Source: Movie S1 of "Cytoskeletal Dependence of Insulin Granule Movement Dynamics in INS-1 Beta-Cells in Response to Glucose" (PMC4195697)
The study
The authors image GFP-labelled insulin granules just beneath the plasma membrane of cultured INS-1 pancreatic beta-cells, track single granules, and test how glucose and drugs acting on actin or microtubules affect their motion.

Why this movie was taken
It is part of the basic description of granule motion, without cytoskeletal drugs. Cells express proinsulin-eGFP, which labels insulin granules (bright spots, shown in greyscale). Left panel, labelled Low Glucose: basal condition, 2.8 mM glucose. Right panel, labelled High Glucose: stimulated, 20 mM glucose, with cells in this condition imaged 3 to 20 min after glucose addition. The caption does not say whether the two panels show the same cell. Imaging is live TIRF at 37°C, which shows only about the 150 nm nearest the membrane, so granules moving deeper leave the view. Acquired at 19 frames per second (about 52 ms per frame); the caption gives playback as 5x real time. No clock or scale bar is visible, and it is not stated whether every acquired frame is included.

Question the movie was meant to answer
How do individual insulin granules near the plasma membrane move in low glucose and in high glucose, and does their motion or number differ between the two?

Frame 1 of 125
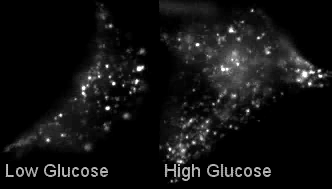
These INS-1 beta-cells keep insulin in dense-core granules, and proinsulin-eGFP makes each granule lying within about 150 nm of the basal plasma membrane visible. From other work, microtubules carry granules largely without net direction, and a submembrane array can withdraw them from release sites (PMC9305484); SNARE proteins tether and fuse those that stay. Cortical actin is classically seen as a barrier that glucose loosens, but that is disputed: one study found little cortical change on stimulation (PMC10641669). Glucose metabolism raises ATP, closes KATP channels, depolarises the cell and admits calcium, which triggers fusion. The experiment asks whether high glucose changes how this near-membrane pool moves or how large it is.

At the start, both conditions already hold a substantial pool. The low-glucose cell has discrete granules scattered through its body and few in its thin, tapering process. The high-glucose field has nearly twice as many granules, crowded into one pointed extension and a lobe on the opposite side, but its footprint is also nearly twice as large, so granules per visible area are about equal. The larger count is therefore not evidence of recruitment by glucose. Bright, sharp granules probably sit closest to the membrane and dim ones deeper, although cargo load and clustering also matter. The haze in the high-glucose cell's centre is probably deeper granules or proinsulin-eGFP in secretory compartments. One frame cannot separate docked from moving granules.

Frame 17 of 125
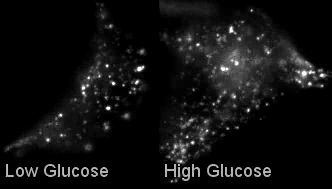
Most granules stay confined near the membrane in both conditions, as expected if they are tethered to the membrane or caged by cortical actin, while a minority move or change depth. In the low-glucose cell, the bright granules keep nearly the same arrangement, with only small shifts and some dimming.

The high-glucose cell shows clearer local rearrangement. The most abrupt is in its crowded lobe: a bright granule that has held still beside a dimmer neighbour swings past it around frames 9–13, covers more than its own apparent width, then settles next to other granules. Along the lower margin, two neighbouring granules separate, mainly because one drifts away along the edge and then slows. Farther along, another granule becomes distinct partway through and persists, either by sliding out of a nearby cluster or by rising toward the membrane. A central granule gradually sharpens beside a bright pair that stays put, which suggests approach from deeper cytoplasm.

Stillness, a quick step and renewed stillness would suit a brief motor pull or a hop between actin cages; the path is too short to distinguish them. No granule shows a convincing flash and spread, so fusion is not demonstrated, and a few movers do not establish a glucose effect.

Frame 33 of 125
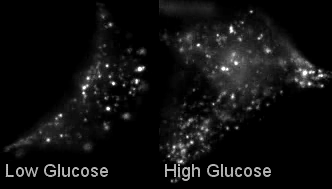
Near-membrane granules still split into a largely confined majority and a few that change depth or position. In the high-glucose cell, the bright central pair and the large granule in the pointed extension hold position, so stimulation has not mobilised everything at once. Beside another bright central granule, a small companion fades in the second half of the interval, while a dim granule just above becomes more distinct from the haze and persists.

Along the lower margin, a granule that had stayed bright and round dims over the last two frames and stretches along the edge into an overlapping double signal. Its peak falls by about a third, but most of the summed proinsulin-eGFP signal remains, so it has not left and its cargo is not lost. Either one granule has begun to move and sink slightly, or two granules lying together have started to part; release would have brightened or emptied the spot.

The low-glucose cell keeps most of its pattern, yet a faint granule appears beside a persistent one near its tapering process. Basal granules are therefore not frozen, and these single events do not establish a difference in mobility or number.

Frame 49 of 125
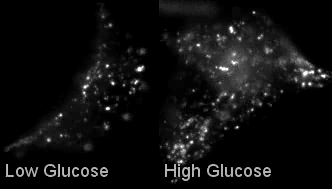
Granules in the high-glucose cell keep exchanging positions over short distances while bright neighbours stay almost fixed, as expected if tethered and mobile granules share the same cortex. The central pair, steady until now, becomes a short row from about midway: its original members hardly move while a further granule becomes resolved among them. The nearby bright granule regains a companion early, and by the end the companion is the brighter of the two. Either could have slid in sideways or risen from the haze, so these are not proven docking events.

Along the lower margin, the granule that had just dimmed and stretched becomes round and bright again within a few frames, a little farther along the edge, leaving a dim spot near its old place. It then holds. This favours a short slip between two confined positions, or two granules parting, over retreat or fusion. In a well-separated pair nearby, one member brightens by about half while the other dims only slightly, so their depths change independently.

The low-glucose cell largely preserves its pattern, but two neighbours on its side edge close the gap between them until they look like one elongated signal, so its granules also make small moves. Local exchange looks more evident in high glucose, but this cell has more granules in view, so tracking is needed to compare movement per granule.

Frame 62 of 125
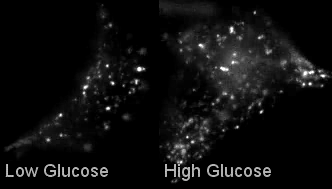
The clearest new behaviour is a granule arriving at the high-glucose cell's lower margin. A weak spot becomes distinct there early in the interval, brightens, shifts a short way along and toward the edge, then slows and persists. Just before and during its appearance, a granule that had long sat farther along the edge smears out and fades. The two are visible side by side for a few frames, so they are probably different granules changing places rather than one that jumped. Rising brightness with little travel suggests approach toward the membrane followed by local confinement, perhaps a motor hand-off to cortical actin or a tether, though docking is not shown. Just inward, a bright granule fades gradually in place, so this local pool both gains and loses members.

Farther up the cell, a long-steady granule becomes elongated from about midway, with a dimmer neighbour trailing it. The combined signal climbs by more than half and lasts, which fits a second granule settling alongside rather than release. The central row becomes more compact, so the granule resolved earlier was probably still loosely held.

The low-glucose cell keeps nearly all its pattern, but the small granule attached to its brightest one swings round to a new side late in the interval, without separating. Basal granules can therefore pivot around one another too, even though rearrangement is commoner in the high-glucose cell.

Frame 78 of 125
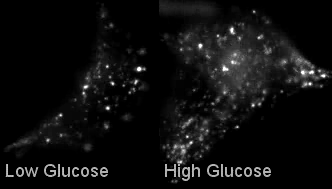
The high-glucose cell loses the granule that had just arrived at its lower margin, so reaching the edge did not secure a lasting place there. The granule holds position and stays bright, then vanishes around the middle of the interval over about three frames. As it goes, its peak nearly halves in one frame while the summed signal falls only modestly, so the spot broadens slightly before disappearing. Cargo escaping through a fusion pore would broaden the spot in this way, but a granule tilting, blurring with motion or retreating could too. From other work, fusion usually brightens eGFP first, because the acidic interior is neutralised (PMC9478610). No such flash is seen, so fusion remains possible but unproven.

Just inward, two granules become a sharper, closer pair as the first is lost, so the margin is still exchanging members. The central row folds into a compact cluster, consistent with its members shifting within a shared cage. Farther up, the elongated granule becomes rounder while keeping well over its earlier signal, so its neighbour has probably packed in closer rather than left.

The low-glucose cell keeps its layout. Dimming is now spread across the whole cell while granules stay in place, which fits photobleaching better than many granules retreating together.

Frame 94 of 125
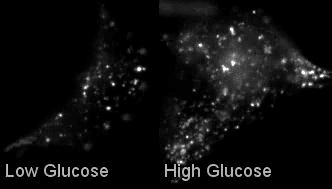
In the high-glucose cell, a granule pays a brief visit to the membrane just inward of the lower margin. It begins diffuse, sharpens and brightens by mid-interval with little sideways travel, stays bright for several frames, then dims again but remains visible. That suggests a rise toward the membrane and a partial retreat, without a stable tether; a fused granule would more likely have lost its signal with a spreading cloud.

The nearby marginal pair behaves differently: its dimmer member shifts slightly to lie level with its partner and brightens late until the two nearly match, so it has probably moved closer to the membrane within a shared confined area. The central cluster loosens again into distinguishable members without dispersing, supporting jostling inside a cage. A bright granule farther from the margin dims gradually in place.

The low-glucose granules largely keep their layout. Short visits like this one change which granules are visible without necessarily changing the pool's size.

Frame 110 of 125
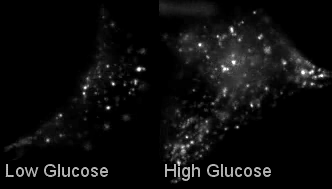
The marginal pair in the high-glucose cell separates in brightness again, so their close match was only a brief shared depth near the membrane. The member nearer the pointed extension dims within a few frames, partly recovers around two-thirds of the way through, then weakens again, while its partner fluctuates but ends bright. Recovery at nearly the same place argues against full fusion with loss of cargo; it fits a granule bobbing vertically on a loose tether or within an actin cage, although a second granule passing beneath could contribute.

Farther inward, between the central cluster and this margin, a faint granule sharpens from about midway and persists with little sideways travel, probably by rising from deeper cytoplasm. The central cluster keeps its arrangement, as do most granules in the pointed extension.

The low-glucose cell also holds its pattern. In both conditions most granules stay confined, and the clearest exchange in high glucose is in depth rather than long lateral runs.

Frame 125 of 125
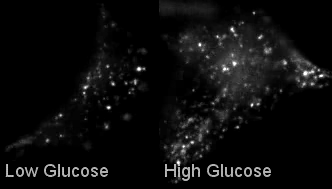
The clearest event is a short lateral run in the upper part of the high-glucose cell. A granule that had been nearly still moves inward, toward the cell centre, over about five frames, covering more than its apparent width, then stops and stays visible; a faint signal remains where it had been. Still, fast, then still is what a brief motor pull would give, though a hop between cages remains possible.

The loosely held member of the marginal pair repeats its vertical excursion. It stays weak and diffuse early on, then sharpens and brightens late at nearly the same place beside its steady partner. A second recovery strengthens the case for a granule bobbing within a cage or on a slack tether, and argues further against release. Inward of this margin, one granule fades in place, while the faint riser I noted last time dims without vanishing. In the pointed extension, the large, long-steady granule makes a small step toward the tip and then holds, which fits a short slip or pull between confined states.

The low-glucose cell keeps its layout with further overall dimming. Overall, confinement dominates both conditions. Local movement and depth exchange are clearer in high glucose, and since granules per area are similar, crowding alone is a weak explanation. Uncertain cell identity still prevents attributing this to glucose, and no fusion is demonstrated.

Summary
INS-1 beta-cells hold insulin granules beneath the plasma membrane, where, from other work, actin and tethers hold them and motors deliver, move or withdraw them. Proinsulin-eGFP shows granules within about 150 nm of the membrane. The 125 frames span about 6.5 s if all were kept, but 5x playback would then need about 95 frames per second, so frames were probably skipped and the real span is probably longer. I therefore use frame numbers.

Most granules stayed confined throughout in both conditions. The low-glucose cell kept its layout from frame 1 to 125, with an occasional faint newcomer (frames 17–33), two neighbours closing up (33–49) and one granule swinging round its partner (49–62). Its mean signal fell by about 65%, against 28% in high glucose, probably by photobleaching. The high-glucose cell rearranged more: a quick step in its lobe (frames 9–13), a granule that arrived at the lower margin by frame 62 and vanished by 78, brightness recoveries suggesting movement in depth (94–125), and a short inward run (114–119). No fusion was demonstrated, and with published rates near one per minute per 200 square micrometres under glucose (PMC9478610), few or none would be expected in so short a clip.

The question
The movie answers this partly. Isolated granules moved about twice as far over 15 frames in high glucose as in low, in both dim and bright granules; dimming the high-glucose cell like the other did not remove the gap. Moves remained small, typically about a fifth of a granule's apparent width, and few exceeded one full width. In this paper's companion movies the gap recurs with taxol and nocodazole but not with cytochalasin D or jasplakinolide, which hints at actin but rests on single cells and unstated scales.

Number did not differ once area is considered: the high-glucose cell shows nearly twice the granules on nearly twice the footprint, and neither count rose after allowing for dimming. The panels may show different cells, and unequal fading suggests unequal light dose or duration, so the mobility gap cannot be credited to glucose alone. In other work on insulin-eGFP cells, stimulation sped arrivals and departures without changing the mean caging diameter (PMC9478610). Many cells, tracked before and after glucose, would be needed.

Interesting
First, one granule at the high-glucose cell's lower margin dimmed and recovered twice at nearly the same place (frames 94–125). It may bob on a slack tether or within an actin cage. I am moderately sure of the recovery, less sure it is one granule. Multi-angle TIRF, with and without latrunculin, would test depth and actin dependence.

Second, the central cluster went from a pair to a row, a compact group and a looser group (frames 33–94) without dispersing, and a low-glucose pair also pivoted without parting. Clustered granules may share a cage or a membrane release site in either condition. The rearrangement is fairly secure; the cause is a guess. Imaging labelled actin and syntaxin alongside granules would distinguish these.

Third, the granule that arrived at the lower margin disappeared over about three frames, broadening slightly without a flash (frames 70–73). It may have retreated, or released cargo. My confidence in either is low. A pH-sensitive cargo reporter would separate them, and residence-time maps would show whether arrival at the edge ensures docking.

